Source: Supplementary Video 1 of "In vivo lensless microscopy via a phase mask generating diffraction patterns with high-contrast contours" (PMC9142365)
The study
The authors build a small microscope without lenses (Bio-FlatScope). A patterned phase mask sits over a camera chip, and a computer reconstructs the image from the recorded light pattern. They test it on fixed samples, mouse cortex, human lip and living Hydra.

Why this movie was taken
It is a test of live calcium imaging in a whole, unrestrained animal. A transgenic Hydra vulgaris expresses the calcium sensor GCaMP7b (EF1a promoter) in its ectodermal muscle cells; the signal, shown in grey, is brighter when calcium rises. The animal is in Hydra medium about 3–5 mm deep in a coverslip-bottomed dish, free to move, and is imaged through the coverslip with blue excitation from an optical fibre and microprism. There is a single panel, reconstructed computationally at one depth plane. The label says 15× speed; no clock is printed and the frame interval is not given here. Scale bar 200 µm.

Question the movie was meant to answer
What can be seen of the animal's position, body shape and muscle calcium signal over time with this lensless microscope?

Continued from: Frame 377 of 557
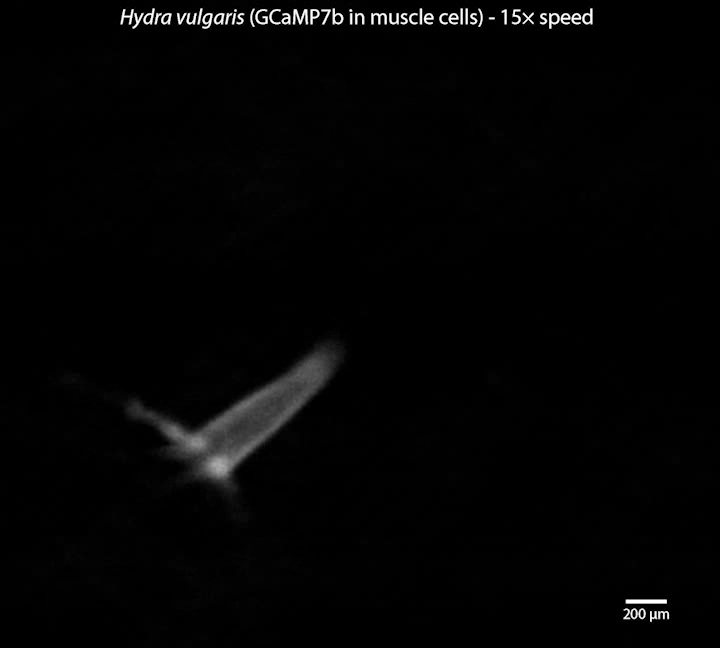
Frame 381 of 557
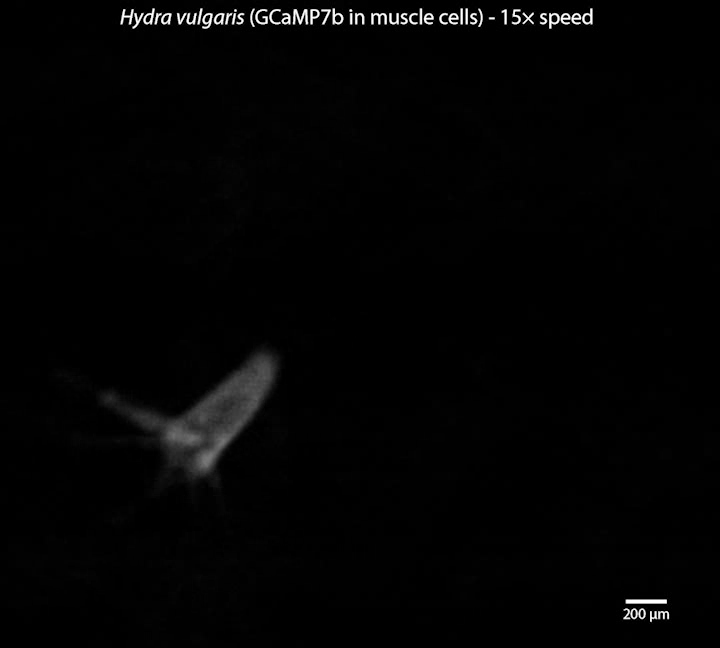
The Hydra nears the end of this contraction as calcium from the latest pulse falls. The column shortens from about 800–850 to 600–650 µm, mostly in the first step and then ever more slowly, and widens by roughly 15–20%, close to constant volume. The foot end is drawn in, while the head shifts less and in the same direction, so the loose animal also drifts or swings.

GCaMP7b signal in the trunk and tentacle bases falls with no new flash; only the foot end brightens briefly, perhaps later calcium there or better focus. Tension again outlasts the calcium peak within one pulse. The trunk walls blur and a dim gap opens between the bright tentacle bases, so slight tilt or defocus probably adds to the dimming.

Several thin, faint tentacles now stand out below and beside the crown, still extended, so not all contract with the trunk. The beaded tentacle keeps its length while dimming, and a faint thread beyond the bead suggests I was wrong to call that its end.

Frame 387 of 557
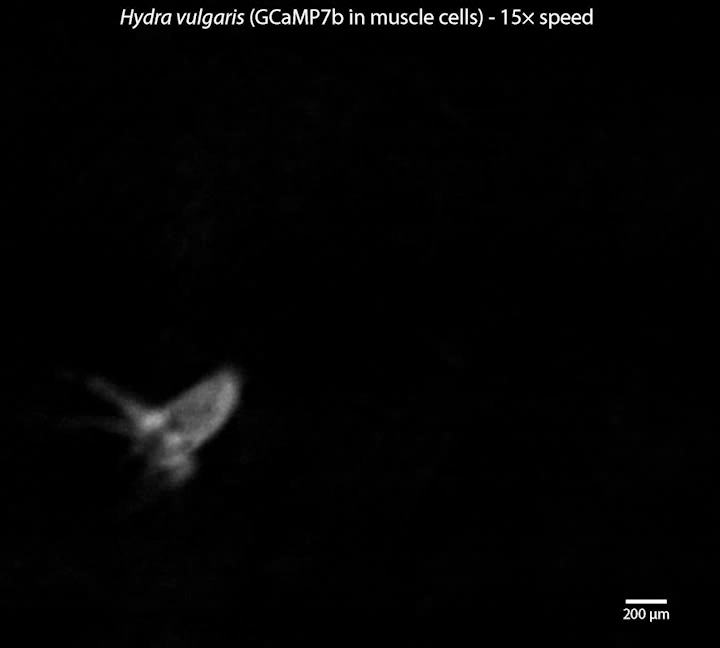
The Hydra's ectoderm fires again, so I was wrong to place the animal near the end of its contraction. GCaMP7b signal first fades in the trunk and crown while the column shortens only from about 600 to 550 µm; then it jumps in one step across trunk, crown and tentacles and stays high. With the jump the foot end draws in quickly and the column rounds into a broader oval, about 500 µm long, the shortest since the first contraction began. This looks like another pulse of the same burst, adding tension before the longitudinal fibres had let go.

The crown's bright spots move farther apart and a third appears between them, while the animal shifts headward and turns. Some tilt toward the optical axis, and better focus, therefore probably contribute to both the shortening and the brightening. Several thin tentacles below the crown give way to a short, bright clump, suggesting that tentacle muscle contracts too, though overlap could look similar. Two other tentacles brighten yet remain extended.

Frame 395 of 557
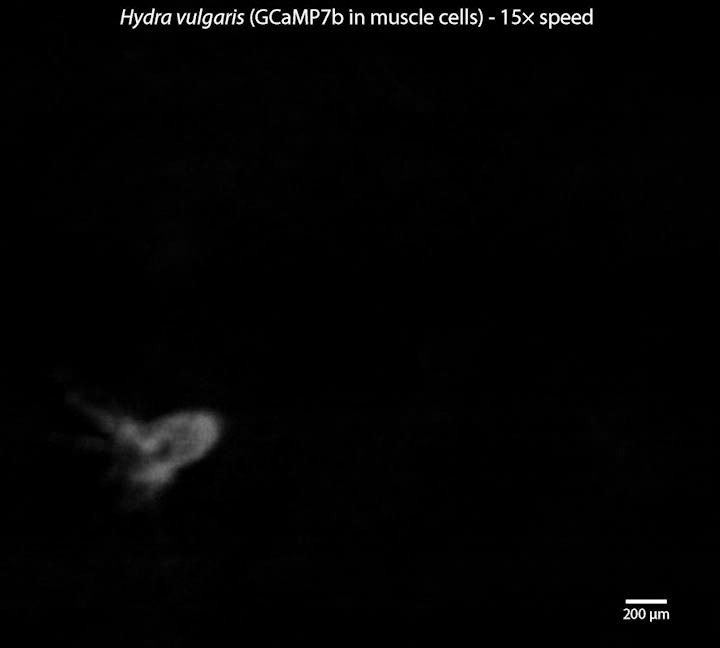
The Hydra's ectoderm fires yet another pulse, bringing this burst to at least four and leaving the animal in its shortest side-on form so far. GCaMP7b signal first declines together in trunk, crown and tentacles while the column creeps from about 500 to 450 µm; it then jumps across the trunk, tentacle bases and the clump beside the crown within two frames, and eases only slightly afterwards. The column ends near 400 µm, rounded. Recent pulses have come roughly eight to nine frames apart, fast enough that each arrives before the longitudinal fibres let go, so tension probably accumulates.

The extra shortening is modest, perhaps because the fibres are near their limit; this jump is also smaller than the last two. The trunk widens little as its foot end swings round and a dark gap opens at the crown, so tilt accounts for some of the shortening and focus for some of the brightening. One tentacle turns from a smooth rod into a beaded one with a bright swelling near its base, probably local contraction, though overlap could mimic it.

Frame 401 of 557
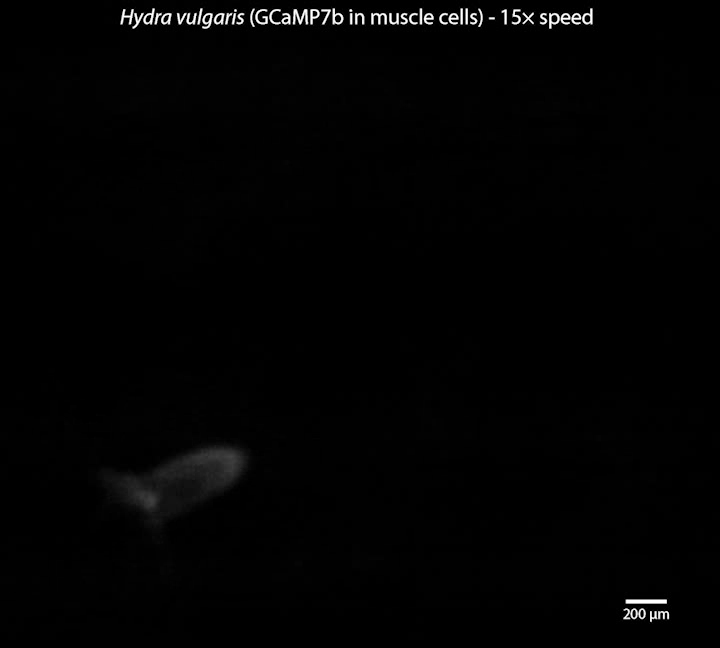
The Hydra's column starts to lengthen again as calcium from the latest pulse falls, the first sign in this burst that tension may be giving way. GCaMP7b signal declines steadily in trunk, crown and tentacles with no new jump, while the column grows from about 400 to 500 µm and narrows slightly. The foot end first moves away from a nearly stationary head; elongation then slows as the whole animal shifts sideways by about 200 µm.

The narrowing is near what constant volume predicts, but within measurement error. The dark gap at the crown closes too, so part of the gain is probably the body turning back into side view, which supports tilt having exaggerated the earlier shortening. Clearing calcium probably lets the longitudinal fibres yield.

The tentacles and one tentacle base fade most while another base stays bright, so defocus probably adds to the dimming. Six frames is shorter than recent pulse intervals, so another pulse could still follow.

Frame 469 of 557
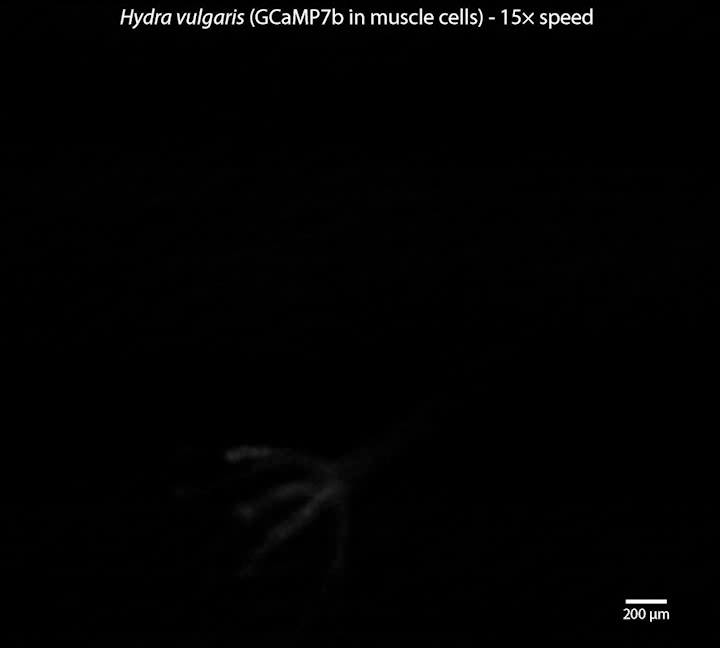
The Hydra relaxes and re-extends, but its ectoderm keeps firing small, isolated pulses that slow the relaxation. Trunk GCaMP7b signal falls early while the animal lengthens from about 450–500 to 700 µm. It then rises in short, synchronous steps along the whole trunk and crown at frame 412 and frames 419–420, with the foot end brightest in the first. Across these pulses the column stays near 700 µm and thickens slightly, so they seem to hold or briefly restore longitudinal tension without starting a full contraction. Once they decay, the column grows slowly to roughly 850 µm before the foot end fades from view. As after the first contraction, endodermal circular fibres probably help.

The whole animal also shifts footward by about 800–900 µm, with the head nearly halting at the end, as a loose body would drift.

From about frame 438 one tentacle carries a bright, thickened distal stretch while the trunk stays dim, which fits local contraction, though turning into focus could contribute. At frame 445 trunk, crown and tentacles all brighten at once, probably a third small pulse, although the head is turning as the trunk leaves focus. At least four tentacles then spread into a fan.

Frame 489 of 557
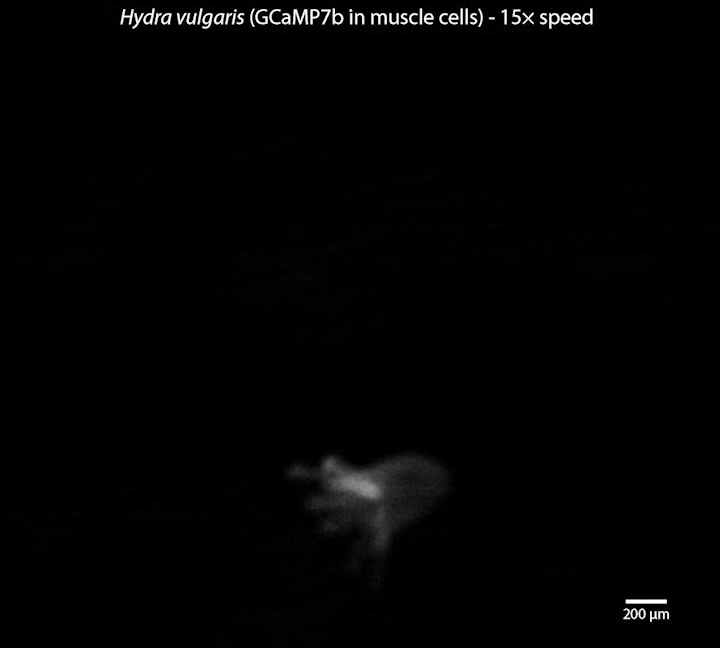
The Hydra contracts for a third time, driven by a closely spaced train of calcium pulses, so the relaxation in the last note was only a pause between bursts. The first step comes at frame 472, when GCaMP7b signal doubles in trunk, crown and tentacles together and the column reappears at about 950–1,050 µm, so my earlier 850 µm missed the faded foot end. Further steps follow at 477–478, 482–483 and 487–489, roughly five frames apart, each adding to signal that has only partly decayed. The column starts to thicken and bow after the first pulse and shortens steeply from the second, to about 560 µm after the third and 370–400 µm at the end, when it is about 390 µm wide. The widening is close to constant volume from the second pulse onward, so this is mostly true shortening. The foot end moves most, but the head is drawn in too, as expected in an unanchored animal.

The pulses come faster than in the second contraction, which suggests stronger drive from the nerve net and lets tension build with little relaxation between them. The tentacles also shorten and thicken, two of them merging into the brightest rod at the crown. Tentacle muscle therefore probably joins in, although overlap exaggerates that brightness.

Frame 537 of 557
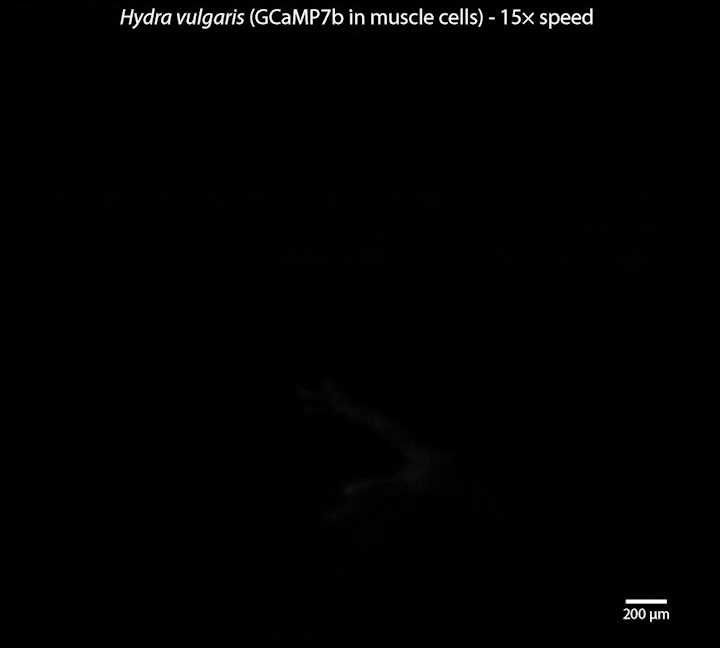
The Hydra's burst continues at first and then ends: small calcium pulses recur to about frame 508, while the animal turns its mouth toward the viewing axis, and only afterwards does it swing side-on and relax. GCaMP7b signal rises by roughly 10–20% in single steps near frames 492, 497, 504 and 508; the last two brighten most of the crown together with little movement. These repeated pulses hold the total signal high on a slow decline, and probably hold the animal contracted.

With the crown facing us, about eight tentacles radiate around the dark oral centre as stubs roughly 200 µm long. Because they point outward in this view, their shortness supports real tentacle contraction during the burst. The column lies behind the crown, so some of its earlier shortness may have been tilt.

After the last pulse, signal decays steeply without further steps as the tentacles reach about 550–600 µm and become thin. Falling calcium probably lets their longitudinal fibres yield, though the turn to side view adds apparent length. Stretching and a move out of focus probably deepen the dimming, since the column re-emerges only faintly and then almost disappears. Its re-extension therefore cannot be measured.

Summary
The Hydra alternates between slow extension and rapid contraction. Ectodermal calcium, reported by GCaMP7b, rises in abrupt body-wide pulses that decay smoothly; trains of pulses accompany shortening by the longitudinal fibres. Synchrony probably comes from the nerve net and gap junctions, and unlabelled endodermal circular fibres probably help re-extension.

Times are frame numbers, since no clock is shown. The animal opens in a burst (pulses near 3, 9, 16 and 29), shortening from about 650 to 430 µm while it tilts and turns. It then extends to about 2,000 µm by 251, with one isolated pulse at 143 and tentacles moving independently. Pulses at 246 and 252 precede shortening to about 1,100 µm by 261, and it re-extends by 329. After an isolated pulse at 353, a stronger burst (368, 377, 386, 393) takes the column to about 400 µm, partly exaggerated by tilt. Small pulses at 412, 419 and probably 445 interrupt the relaxation. A third contraction starts with pulses from 472 onward, about five frames apart; weaker ones last until about 508, then the animal relaxes and fades by 537. The foot never appears firmly anchored, so the animal drifts and pivots throughout.

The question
The movie answers it partly. Position and posture are followed well while the animal lies near the reconstructed plane: the long, thin column at 177 and 329, the short oval at 387, and individual tentacles throughout. Body-wide calcium pulses are also readable. Some coincide with real shortening and widening (253, 369, 377, 478), and others occur without clear shortening but rise along the whole trunk in one or two frames and then decay (143, 246, 353). Slow or local brightness changes are not secure, because brightness also depends on focus, tilt, overlap and stretching, and faded feet made several lengths too short. By 537 the column is nearly lost. No individual muscle cells or spreading waves are resolved.

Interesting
Pulse number and spacing may set contraction depth. Isolated pulses (143, 353) gave no clear trunk shortening; two pulses six frames apart (246, 252) came before shortening to about 1,100 µm; four or more, about five to nine frames apart, accompanied shortening to about 400 µm. Tension may accumulate because fibres relax more slowly than calcium clears. Moderate confidence, since pulse sizes, starting lengths and tilt differed; test by pacing pulses optogenetically while measuring three-dimensional length.

Full contractions began roughly 105–115 frames apart, but the opening burst came about 250 frames before the first of them and isolated pulses fall between, so a regular slow pacemaker is only weakly supported. Low confidence; test with hours of recording, known frame timing, and neuronal GCaMP or nerve-free animals.

Tentacles brightened and moved independently between bursts, yet several shortened and thickened with the trunk during the second and third contractions. Head and tentacle muscle may have its own drive that body-wide firing overrides; tentacle pulses separate from contraction bursts are known from other recordings (PMC8324302). Low to moderate confidence, since overlap and tilt mimic brightening; test with volumetric imaging alongside a calcium-insensitive reference fluorophore in the same cells, and by comparing tentacle and trunk signals before and after blocking gap junctions.

